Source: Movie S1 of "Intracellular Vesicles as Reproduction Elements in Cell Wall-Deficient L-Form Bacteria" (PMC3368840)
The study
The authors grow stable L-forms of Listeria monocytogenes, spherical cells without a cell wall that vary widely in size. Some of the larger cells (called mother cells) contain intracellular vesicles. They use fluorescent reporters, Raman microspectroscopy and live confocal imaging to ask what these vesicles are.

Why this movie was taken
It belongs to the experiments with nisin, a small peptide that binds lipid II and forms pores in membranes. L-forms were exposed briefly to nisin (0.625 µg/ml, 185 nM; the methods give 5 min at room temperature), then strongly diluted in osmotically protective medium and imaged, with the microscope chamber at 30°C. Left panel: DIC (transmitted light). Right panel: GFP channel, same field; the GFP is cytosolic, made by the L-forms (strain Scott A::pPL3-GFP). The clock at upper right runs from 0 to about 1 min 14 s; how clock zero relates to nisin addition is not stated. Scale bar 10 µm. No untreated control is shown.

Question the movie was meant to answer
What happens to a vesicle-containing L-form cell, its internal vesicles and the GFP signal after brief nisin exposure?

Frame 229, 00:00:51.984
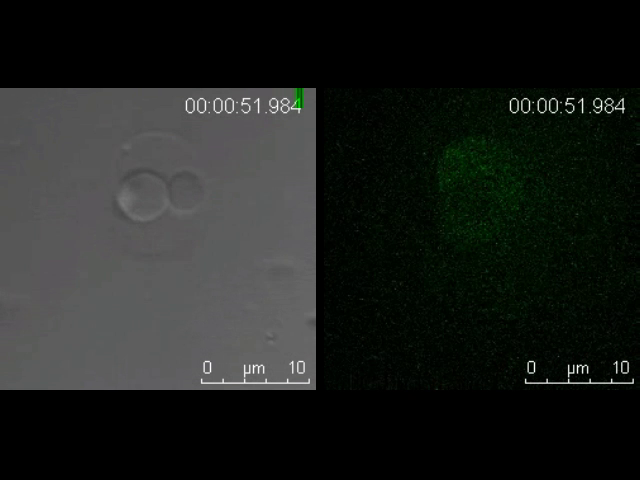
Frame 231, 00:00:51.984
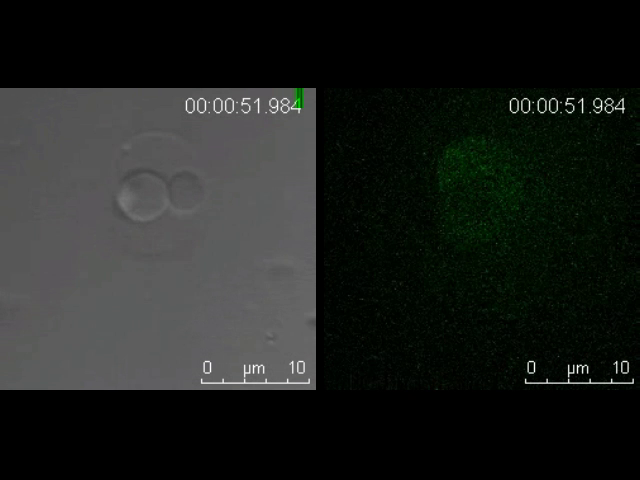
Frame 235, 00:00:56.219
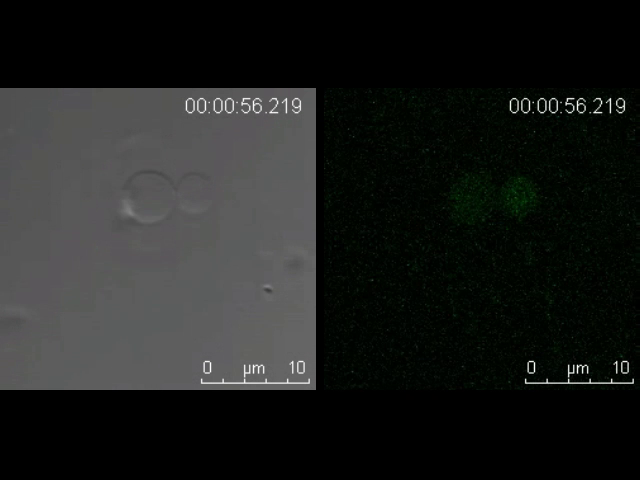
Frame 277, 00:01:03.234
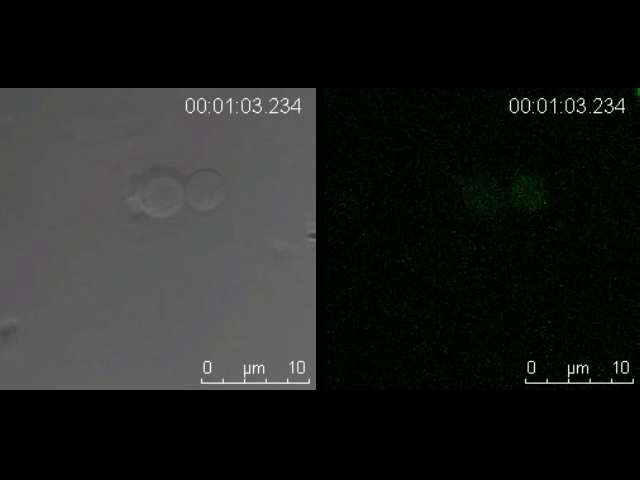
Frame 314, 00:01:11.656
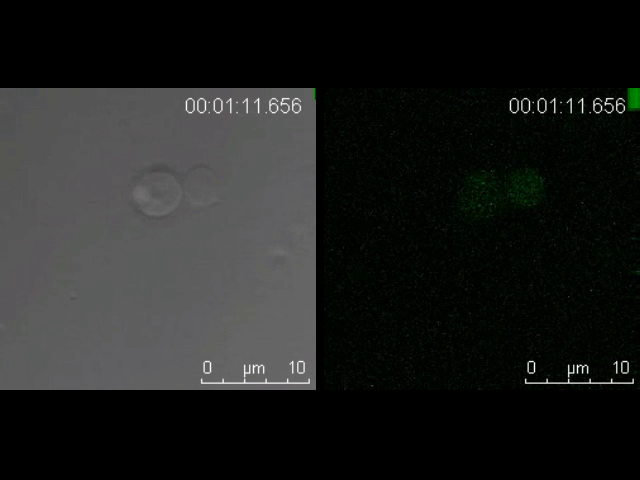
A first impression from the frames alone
Both released vesicles hold low, unequal GFP, far below the mother's cytoplasmic level. After the mother's GFP has dispersed, both vesicles show weak disc-filling GFP (earlier notes: about 6% and 11% of the mother's displayed level), and the smaller is consistently brighter. Vesicles that had enclosed undiluted cytoplasm should be nearly as bright as the mother, so these probably hold mostly external-like fluid. Three origins remain: dilute cytoplasm trapped at formation, slow entry through the vesicle membrane, or brief entry at lysis followed by resealing. The third is worth testing because the GFP cloud around the vesicles at 51.984 s is also weak, so a brief pore could load them to a similar level. The larger vesicle already looked slightly dimmer than that cloud, so any loading was incomplete there.

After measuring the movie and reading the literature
Released L-form vesicles hold weak, unequal GFP
When one wall-less Listeria cell bursts, the two internal bubbles it sets free each hold a little green protein, about 6% and 11% of the parent's displayed brightness, and the movie cannot show whether it was inside before the burst or entered during it.

The test that would settle this finding cannot be run on this movie. Before the burst, light from the mother covers the vesicles; in the one exposure just after it, the escaping GFP does. So the origin of the vesicles' GFP stays open.

What is seen is sound but comes from one cell. A GFP-filled, wall-less Listeria bursts between the exposures at 50.6 and 52.0 s and leaves two intact vesicles. The large one sits 12.6 grey levels above background and the small one 22.1, against about 203 for the mother's cytoplasm: 6% and 11% of its displayed level. The small one is brighter in 15 of 15 exposures. Blank areas give -0.2±0.6. The signal fills the lumen, and clipping of the mother does not explain the gap. Display scaling is unknown, so these are not concentrations, and softer focus may dim the large disc.

The time course is mixed. The small vesicle is flat for about 20 s. The large one rises by about 2 levels (p=0.02), late in the record, which speaks mildly for the authors' recovery after release, or for focus drift. Neither vesicle loses GFP or clearly changes size. The first clean exposure is at 54.8 s, so about 4 s after the last intact image are unresolved. I first thought frame 229 showed the vesicles already at their final level, but other patches of the ghost are as bright.

I favour dim content sealed in before lysis, at about 55%. Pre-lysis readings are higher than post-lysis ones and so allow it; one further cell, Figure 6C, shows weak vesicle signal before and after collapse; and intact nisin-treated mothers hold vesicles of intermediate or no GFP. Brief loading followed by resealing stays at about 15-18%, recovery after release at about 12%, and entry during nisin exposure at about 10%. The first reader's inference that weak GFP means mostly external-like fluid is reasonable, but immature or quenched GFP would look the same.

Little is new. Figure 6B is this event and displays both dim vesicles, the smaller one brighter; the text calls weak GFP typical of freshly released vesicles and reads it as activation. The nearest paper opened, the 2016 Listeria study, says that large primary vesicles resemble medium and lack cytoplasmic markers; Kitasatospora L-form vesicles enclose medium. Two measured fractions and a 20 s time course in one cell are what is left. A leakage dye with z-stacks across lysis, in many cells, would decide.

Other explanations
1) Brief loading at lysis, then resealing (about 18%): FOR, the cloud is of similar level and the window from 50.578 to 54.812 s (about 4 s) is not resolved for the vesicles; AGAINST, two adjacent vesicles end up twofold different, stay intact and do not change size clearly. Needs a medium dye; not run in the source. 
2) Entry during nisin exposure, before the movie (about 10%): FOR, Figure 6A intermediate vesicles; AGAINST, vesicles with faint GFP also occur in Figure 3, shown without nisin; one vesicle in Figure 6A is black. No matched untreated control. 
3) Fluorescence recovery after release by oxidation or a pH shift, the paper's reading (about 12%): FOR, the large vesicle's slight rise; AGAINST, the small one is flat and most of the signal is present at the first clean exposure. A step within the first 4 s is not excluded. 
4) Slow entry after lysis (about 2%): no external GFP remains to supply the rise and the small vesicle is flat. 
5) Autofluorescence or optics (about 3%): noise excluded; no unlabelled strain shown. Focus may exaggerate the inequality, as the large disc is softer, though smaller size alone would not make a vesicle brighter.

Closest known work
Nearest: PMC5123018 (opened; Listeria L-forms, 2016): large primary internal vesicles have content like the surrounding medium and lack GFP, RFP and DNA stain, while secondary vesicles inside them hold cytoplasm. Same: primary vesicles poor in cytoplasm. Differs: no measurement of vesicle GFP across lysis; here it is weak instead of absent. PMC3368840 (opened; source): same event and weak, variable GFP, read as activation. PMC9500057 (opened): Kitasatospora L-form vesicles form by invagination and enclose external medium. PMC10963365 (opened): hollow vesicles formed by invagination in Exiguobacterium protoplasts and released by lysis. PMC12415194 (abstract only): graded leakage through transient peptide pores in lipid vesicles, a precedent for loading, not L-forms. Left as new: only the two measured fractions and their short time course in one cell.

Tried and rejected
My first draft said that the vesicles were at their final level in the first exposure after lysis. Withdrawn: at frame 229 neither stands out from other ghost patches. Saturation (rejected; display gamma and detector offset unknown). Noise (rejected). Rim signal (rejected). Swelling as a sign of pore opening: no clear change, but the DIC fit varies by about 10%. Before/after content test failed for stray light. A first peak finder misplaced the large vesicle at frame 319; two-disc fits replaced it. Figure files were not available to scripts, so figures were judged by eye. Seven searches found no measurement of GFP loading of L-form vesicles at lysis.

